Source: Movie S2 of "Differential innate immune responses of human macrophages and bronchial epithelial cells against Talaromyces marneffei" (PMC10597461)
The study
T. marneffei is a thermally dimorphic fungal pathogen thought to infect people through inhaled conidia (spores). The authors expose human blood-derived macrophages and human bronchial epithelial cells (hBECs) to live conidia in culture and examine host gene expression, the location of the fungus and its survival.

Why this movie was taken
It is the low-magnification (20×) live view of hBECs cultured with conidia of T. marneffei strain PM1. According to the methods, conidia were added at about 3 per cell, one day after the hBECs were seeded, and imaging began 1 h later on an inverted microscope, with an image every 5–10 min for 24 h. The exact interval for this file is not stated. Single greyscale panel, apparently transmitted light (phase-contrast-like); the methods mention no fluorescent label for the live imaging. No clock or scale bar is visible in the first and last frames.

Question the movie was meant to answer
How do hBECs and conidia interact over about a day in culture, and how do the exposed cells behave?

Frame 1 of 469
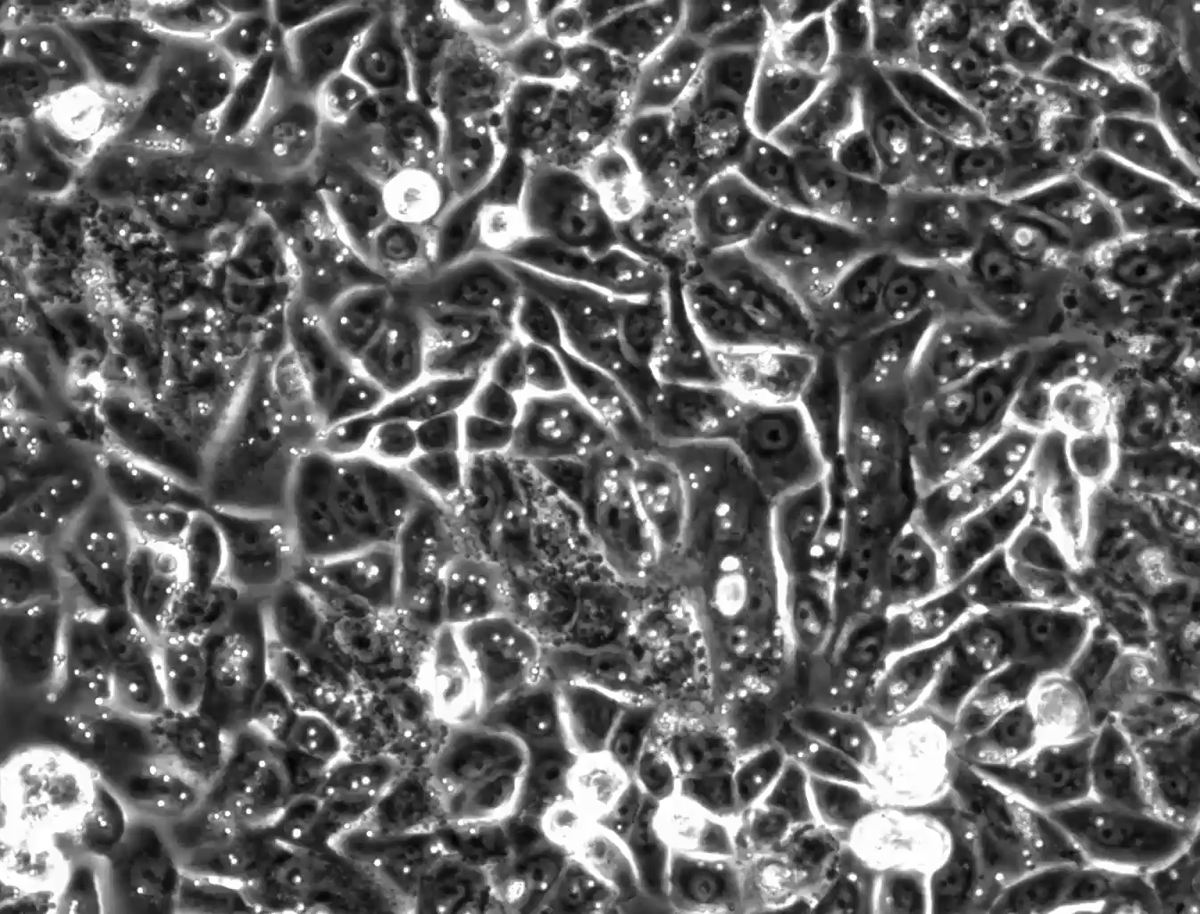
Human bronchial epithelial cells line the conducting airway, where they form a barrier against inhaled spores. Many epithelial cells can also engulf particles by wrapping them in actin-driven membrane, though they are not professional phagocytes. Conidia of *T. marneffei*, a few micrometres across, must stick to such cells before being taken up, killed or left to germinate; at 37 °C this fungus usually shifts to a yeast form. The experiment asks which of these fates follows, and what the carrier cells do meanwhile.

About 1 h after exposure, the epithelium is a nearly confluent sheet of flattened polygonal and elongated cells, many with clear nuclei and prominent nucleoli, as expected of spread, active cells. The conidia are probably the small, uniform, refractile dots, seen singly and in groups of two to several over most cells. Some groups sit beside nuclei, which suggests early uptake and inward transport, but phase contrast alone cannot separate internal spores from those on top, or every spore from a vesicle or lipid droplet. No hyphae are evident. The sheet is uneven: coarse granular patches may be stressed cells or debris, and bright rounded cells could be dividing, loosely attached or dying. Later behaviour must decide.

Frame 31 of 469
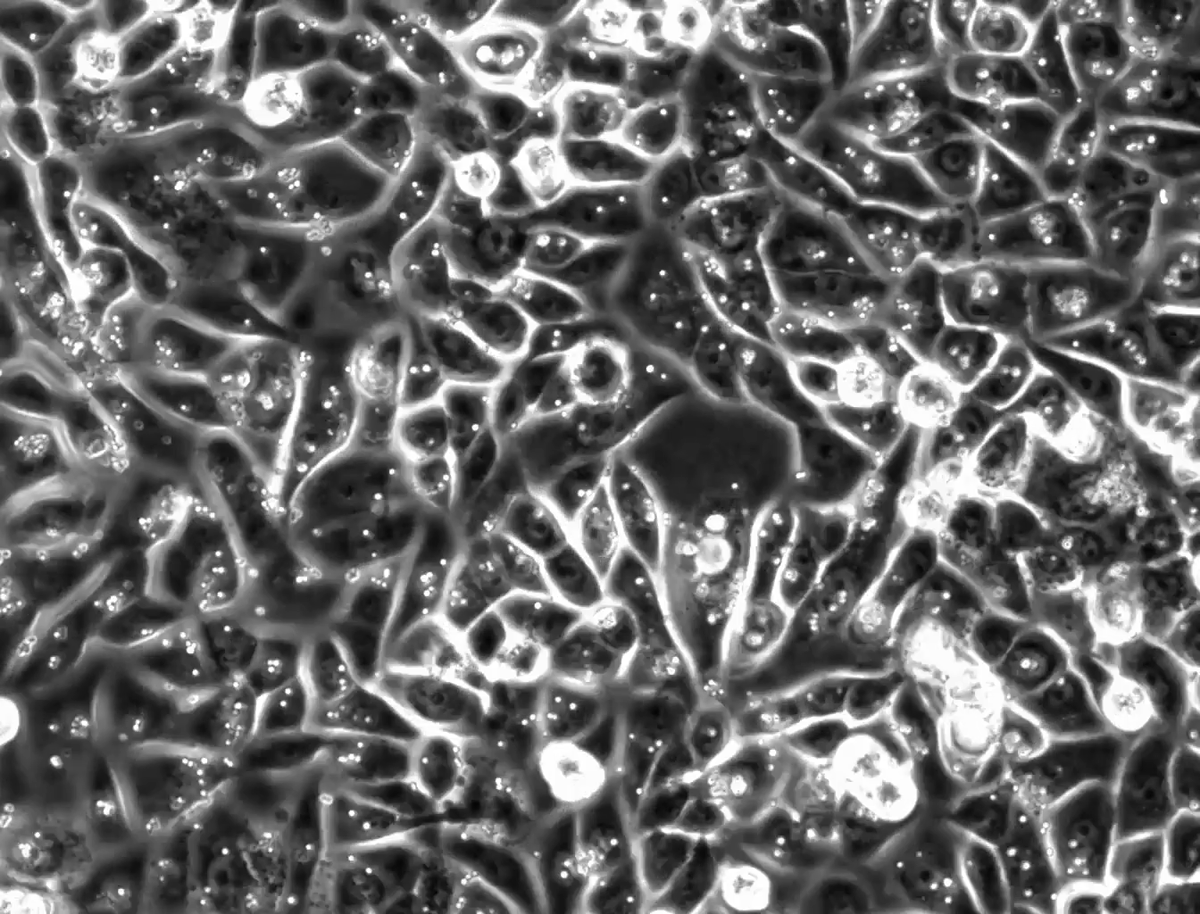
The epithelium is behaving as a motile sheet, with cells sliding past one another, stretching and exchanging neighbours while most stay spread and keep their contacts. Crawling driven by actin and adhesion turnover probably underlies this. The coarse granular patches in the centre and upper left have largely given way to smooth, outlined cells, perhaps because neighbours spread over debris or damaged areas; focus drift in between hides how. Near the centre, a smooth polygonal area has enlarged beside narrow, radially stretched cells; it is either a very thinly spread cell, possibly the one with a visible nucleus there earlier, or a small gap under tension.

Conidia-like dots remain small and compact, with no visible germ tubes. Many tight groups lie beside nuclei even as cells move, which favours firm attachment or uptake without proving it. The large bright clumps persist while changing shape and shifting, so they are poorly explained by mitosis alone and more likely include loosely attached or dying cells.

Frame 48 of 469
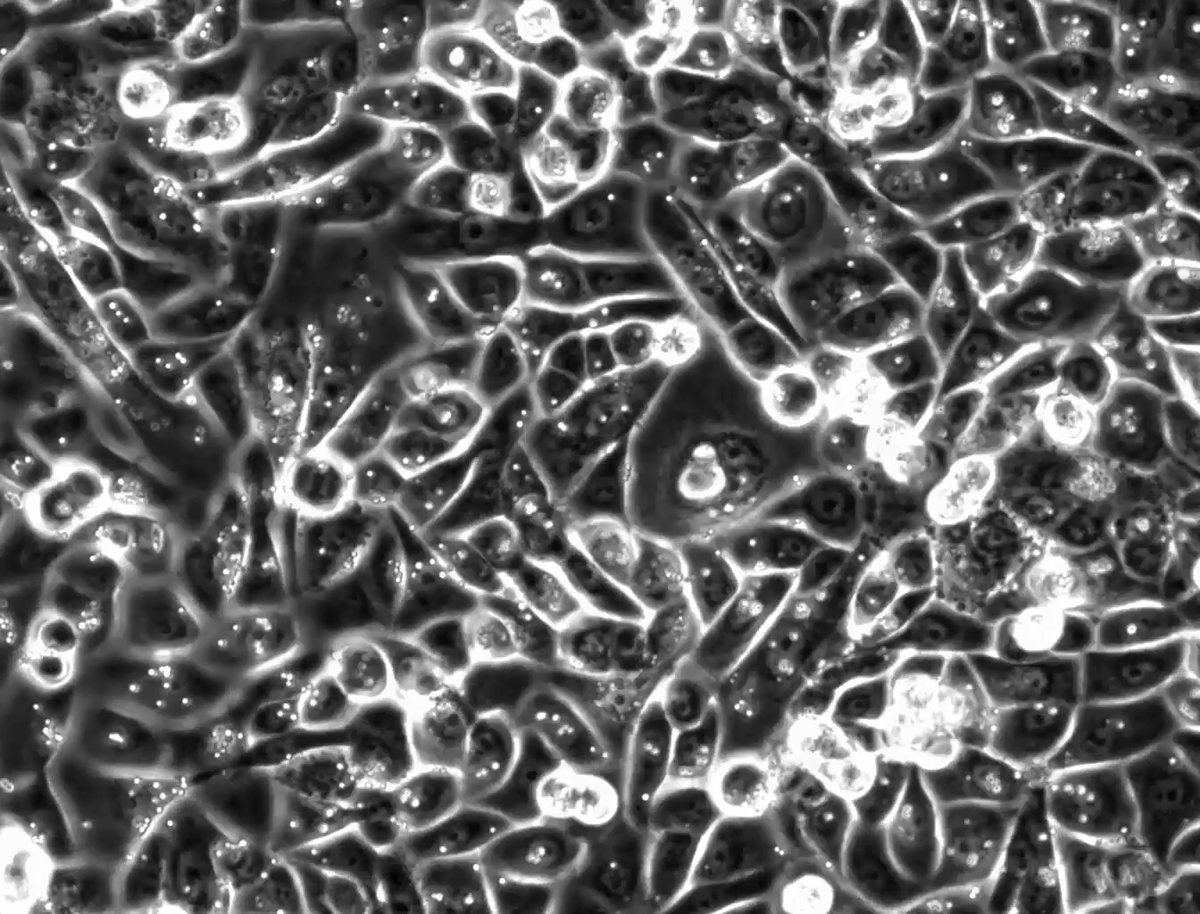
The epithelium keeps migrating and now appears to be dividing. Near the left edge, a cell rounds into a smooth sphere with a dark centre, holds that shape, then resolves into two joined rounded cells; a second pair forms just below it. This sequence fits mitotic rounding and cytokinesis, although chromosomes are not resolved. Other smooth, dark-centred spheres have appeared, including one just above and right of the large central cell, and are probably mitotic too.

The central smooth area now reads as a thinly spread cell, not a gap: a granular perinuclear region emerges within it as narrow neighbours withdraw. It carries two bright bodies, too large for typical single conidia, perhaps debris or engulfed cell remnants.

Injury or stress coexists with growth. Among the cells to its right, a coarse, vesicle-rich patch becomes distinct and persists, consistent with vacuolation or degeneration, while irregular bright clumps move and regroup. Conidia-like dots stay compact, without visible germ tubes; their clusters still travel with cells.

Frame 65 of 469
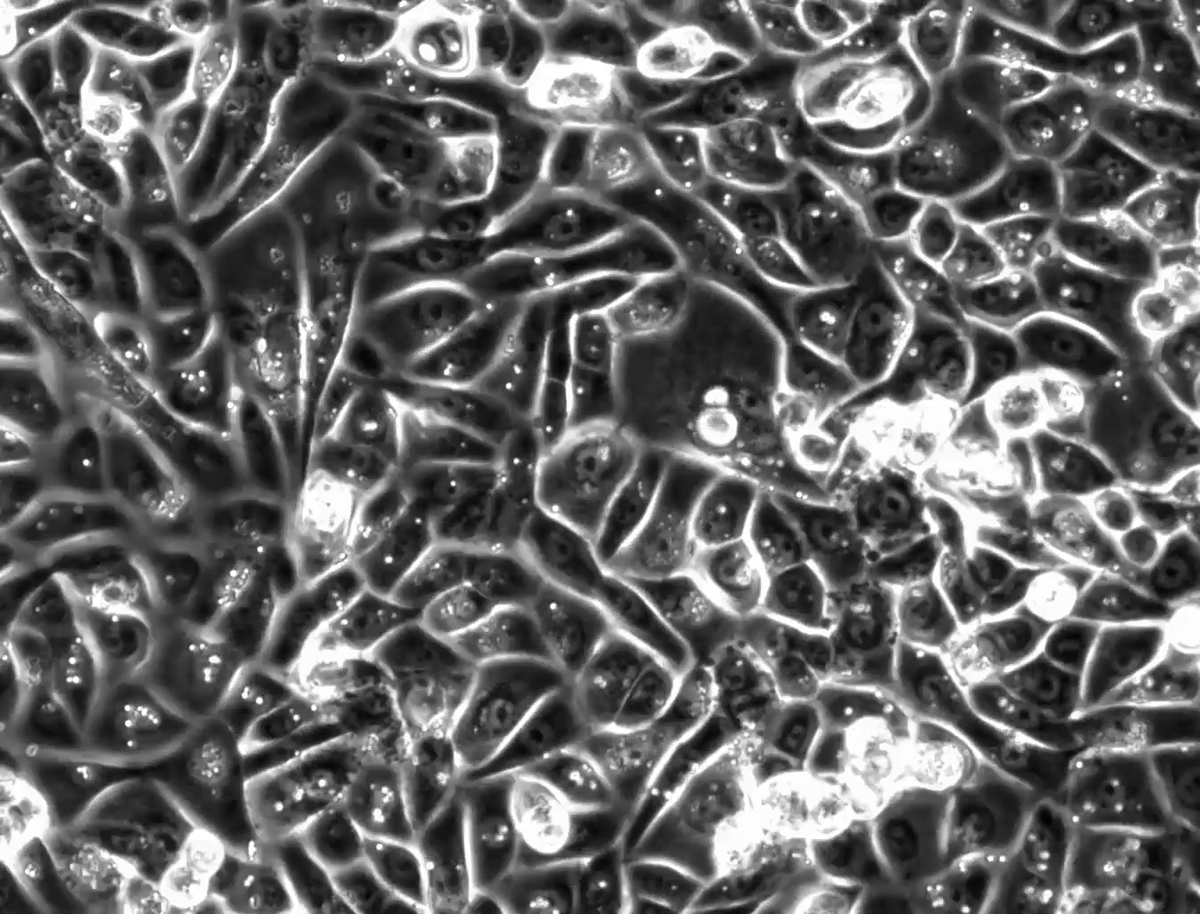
The epithelium completes at least two divisions, confirming that the dark-centred spheres were mitotic. The sphere at the base of the elongated, fan-like cells, and the one beside the large central cell, each hold their shape before splitting into paired rounded cells. Proliferation therefore continues despite exposure to conidia. The fan-base division ends unevenly: one member of the pair shrinks into small lobes, then a compact, granular bright body sits at the site. A daughter may have stayed rounded or died, unless a loose neighbour rolled over it.

The vesicle-rich patch does not persist as I suggested: it fades as outlined cells occupy the area, and similar dark-vesicled patches appear nearby, one surrounding a still-visible nucleus. This favours transient vacuolation or membrane blebbing over simple degeneration.

Sheet movements gather loose, bright clumps into larger aggregates, probably of rounded or dying cells. Toward the upper right, one bright mass comes to lie inside a cell-like outline, suggesting engulfment of a neighbour or its remains, though overlap is possible. Conidia-like dots remain compact, without visible germ tubes.

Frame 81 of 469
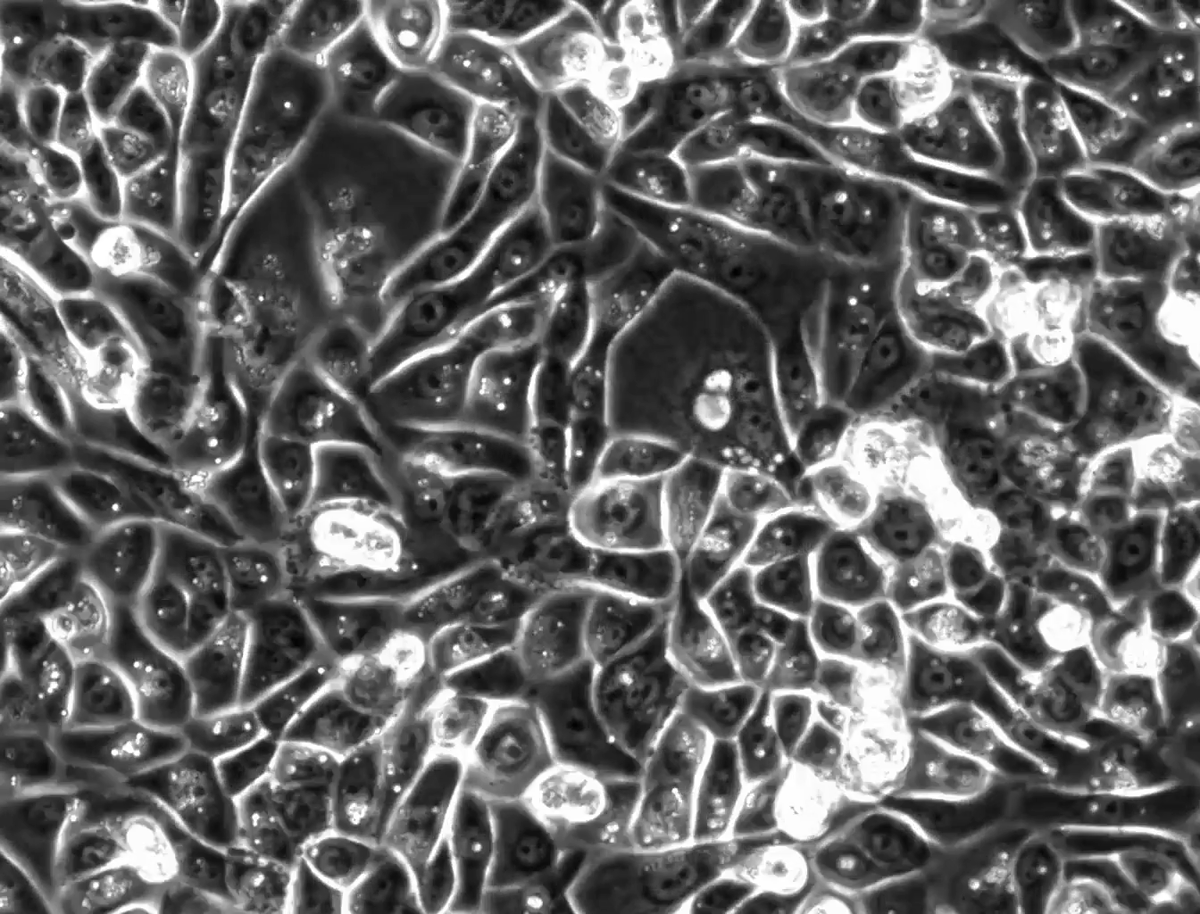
The epithelium is still remodelling, through cells changing shape and exchanging neighbours. In the fan-like group, the narrow cell or ridge dividing the broad smooth area shortens and fades, leaving a second very thinly spread cell with granules gathered near its centre. Below the large central cell, the column-like row breaks up into compact polygons. Such changes probably reflect uneven actomyosin tension and adhesion turnover. The central cell keeps its two bright bodies, so they are not being rapidly broken down or expelled.

The aggregates of rounded, probably dying or loosely attached cells split, turn and regroup, as expected of material carried on a moving sheet. The mass I thought engulfed near the upper right now lies at the edge of its outline, which weakens that reading. One smooth sphere toward the right stays round without dividing; prolonged mitosis or death remains possible.

Dark-vesicled patches again fade and appear elsewhere, supporting transience. Conidia-like clusters stay perinuclear and compact, without visible germ tubes.

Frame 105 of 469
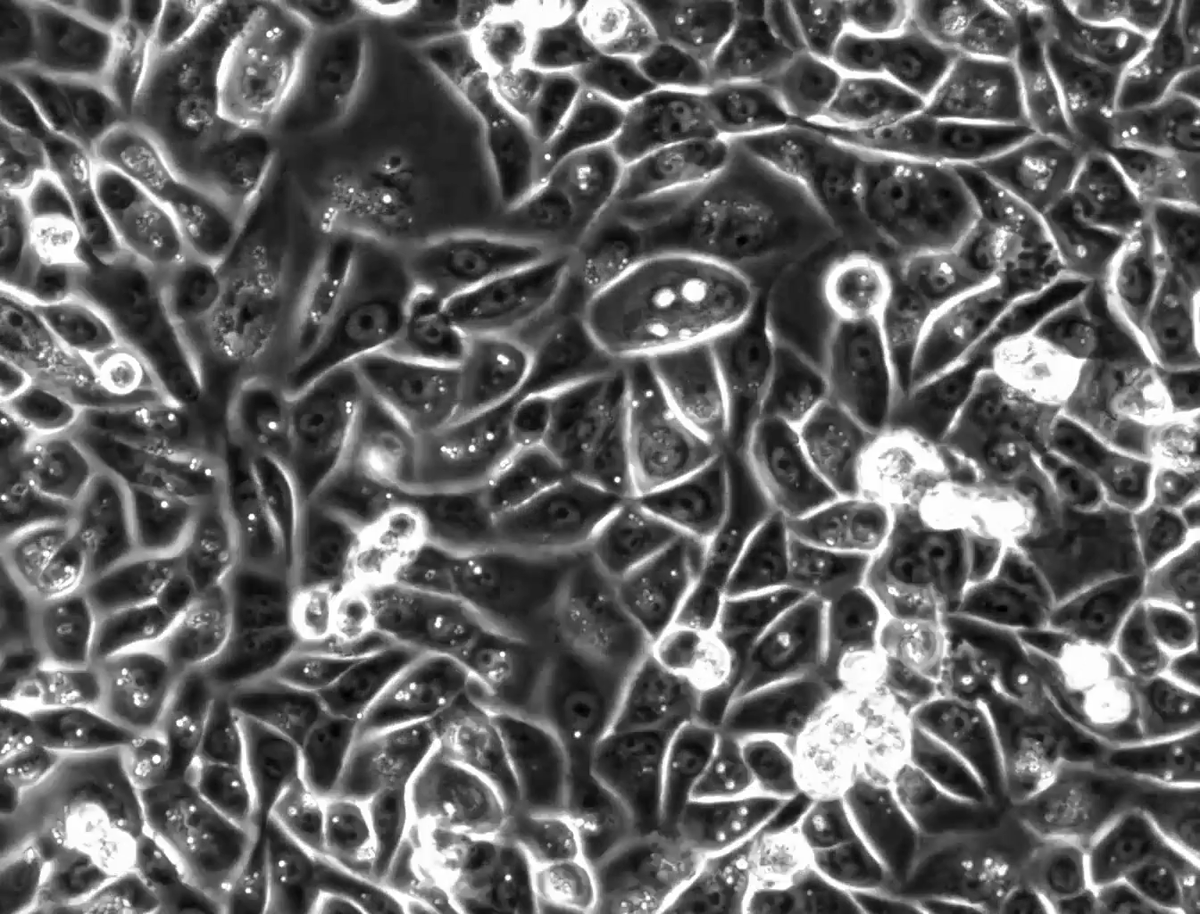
The large central cell has retracted its thin margins and become a compact oval, while neighbours occupy the vacated area. Weakened adhesion at its edge or stronger actomyosin contraction could cause this; preparation for division is possible, but the cell has not become a sphere. Its two large bright bodies move with it, favouring internal or firmly attached cargo. Two smaller bodies now lie near its lower margin, where a group of conidia-like dots had been, so gathering or merging of small cargo explains them better than fragmentation of the large ones. Just above, another thinly spread cell has expanded, and the fan-like one remains flat, so retraction is not sheet-wide.

Proliferation continues at several sites: spheres beside the left-centre clump, in the lower sheet and right of centre each split into paired cells. Right of centre, one daughter is smooth and dark-centred while its partner is bright and granular. Another cell has rounded to the right of the retracted cell. At the central-right aggregate, one rounded cell appears to spread again, so not all rounded cells there are dying. The two bright spheres toward the right remain undivided, favouring detachment or death over mitosis. Conidia-like dots remain compact, without visible germ tubes.

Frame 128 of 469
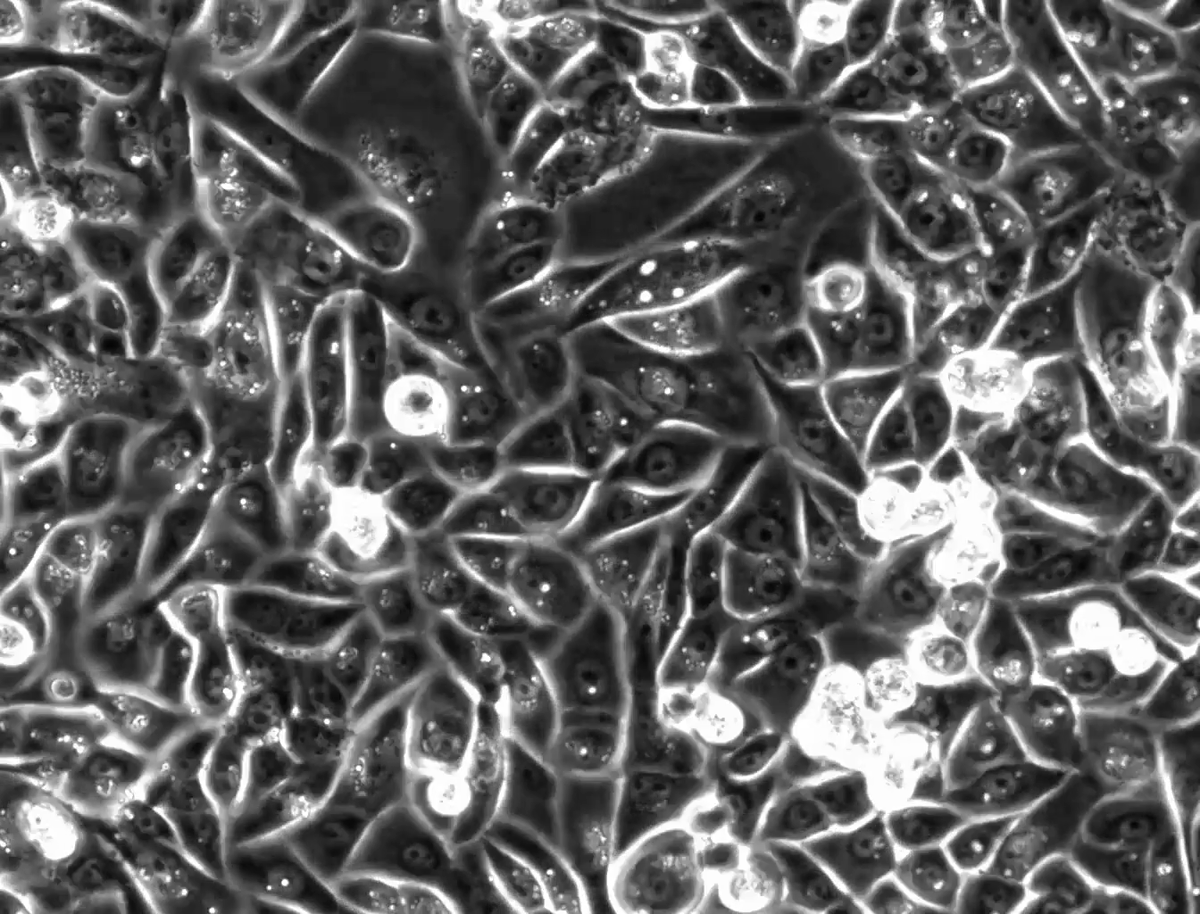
The large central cell regains adhesion or relaxes without dividing: its compact oval narrows, tapers at both ends and becomes a slanted spindle among its neighbours. This weakens my earlier idea that it was preparing for mitosis. It still carries four bright bodies, but the two large ones shrink until all are similar in size. Because their number does not rise, shrinkage, perhaps by digestion of engulfed debris, fits better than fragmentation, although focus could contribute.

The sphere to its right divides. It splits into two bright bodies that pass through a lobed, irregular stage; one becomes a flat cell while the other is still round at the end of the interval, so the daughters regain adhesion at different times. The daughters beside the left-centre clump flatten into the sheet, completing their division. A new smooth sphere nearby persists without splitting, so mitosis is likely but unproven.

Beside the central-right aggregates, cells develop beaded, dark-vesicled margins, then regain smooth edges while their nuclei stay visible. This points to reversible blebbing or fluid-filled vesicles at cell contacts, not immediate death. Conidia-like dots stay compact, without visible germ tubes.

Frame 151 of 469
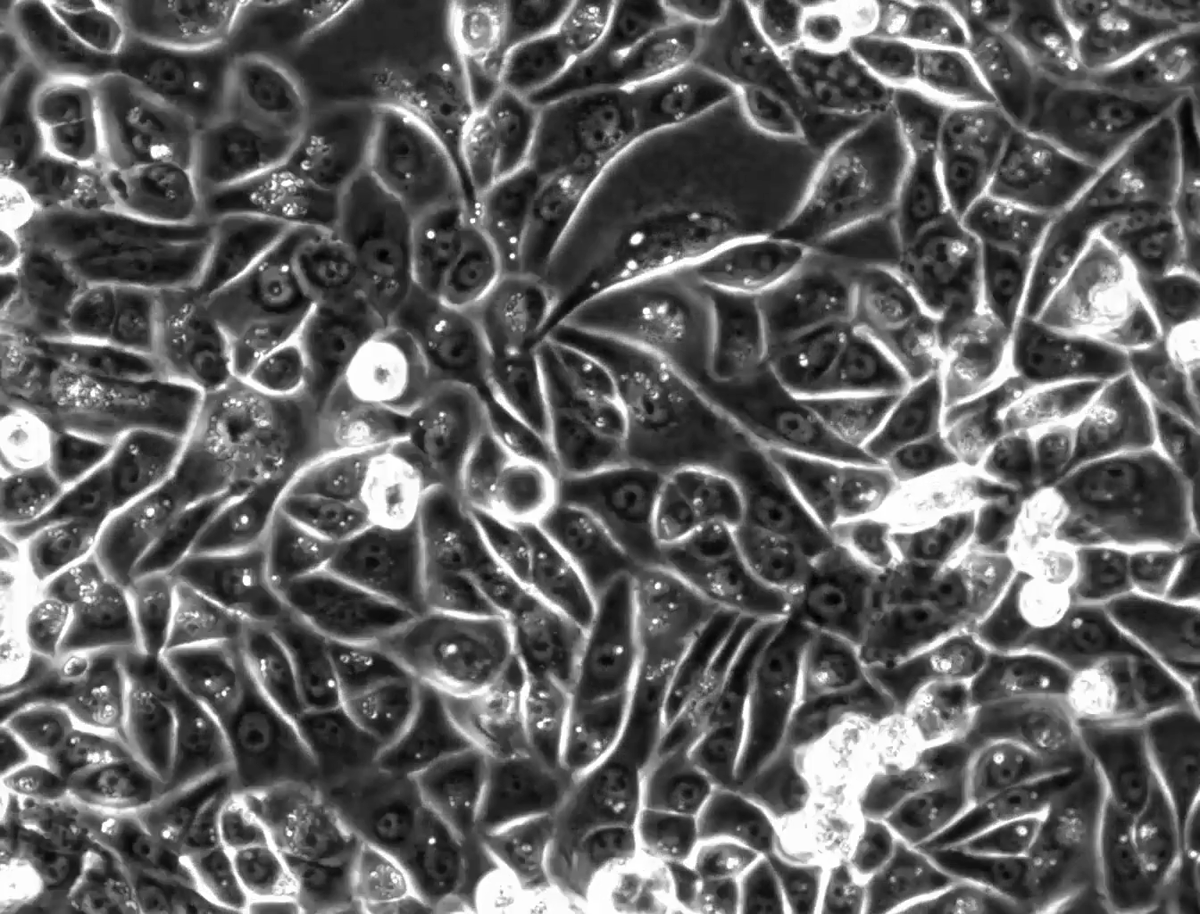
The large central cell takes over space as its thin neighbour retreats. The broad, granule-rich cell lying over it pulls its own nucleus and granules away to the right and becomes a narrower, separate cell; the large cell's spindle then widens until its nucleus and remaining bright bodies lie at the base of a broad, nearly organelle-free lamella. Renewed adhesion and actin-driven protrusion could explain this, although part of the lamella may already have been its own, hidden by overlap. The bodies still travel with it but are fewer and smaller, so its cargo is dwindling or leaving focus.

Between the two right-hand aggregates, a cell stands up with a bright curved edge, then quickly loses that edge as dark vesicles appear around its still-visible nucleus. They are fewer by the end, so blebbing or fluid release during flattening fits better than lysis.

The left-centre sphere stays round without splitting, weakening my mitotic reading; arrest or detachment is possible. To its right, an oval cell progressively rounds, probably entering mitosis. The bright pair on the far right comes apart, as loosely attached cells would. Conidia-like dots remain compact, without visible germ tubes.

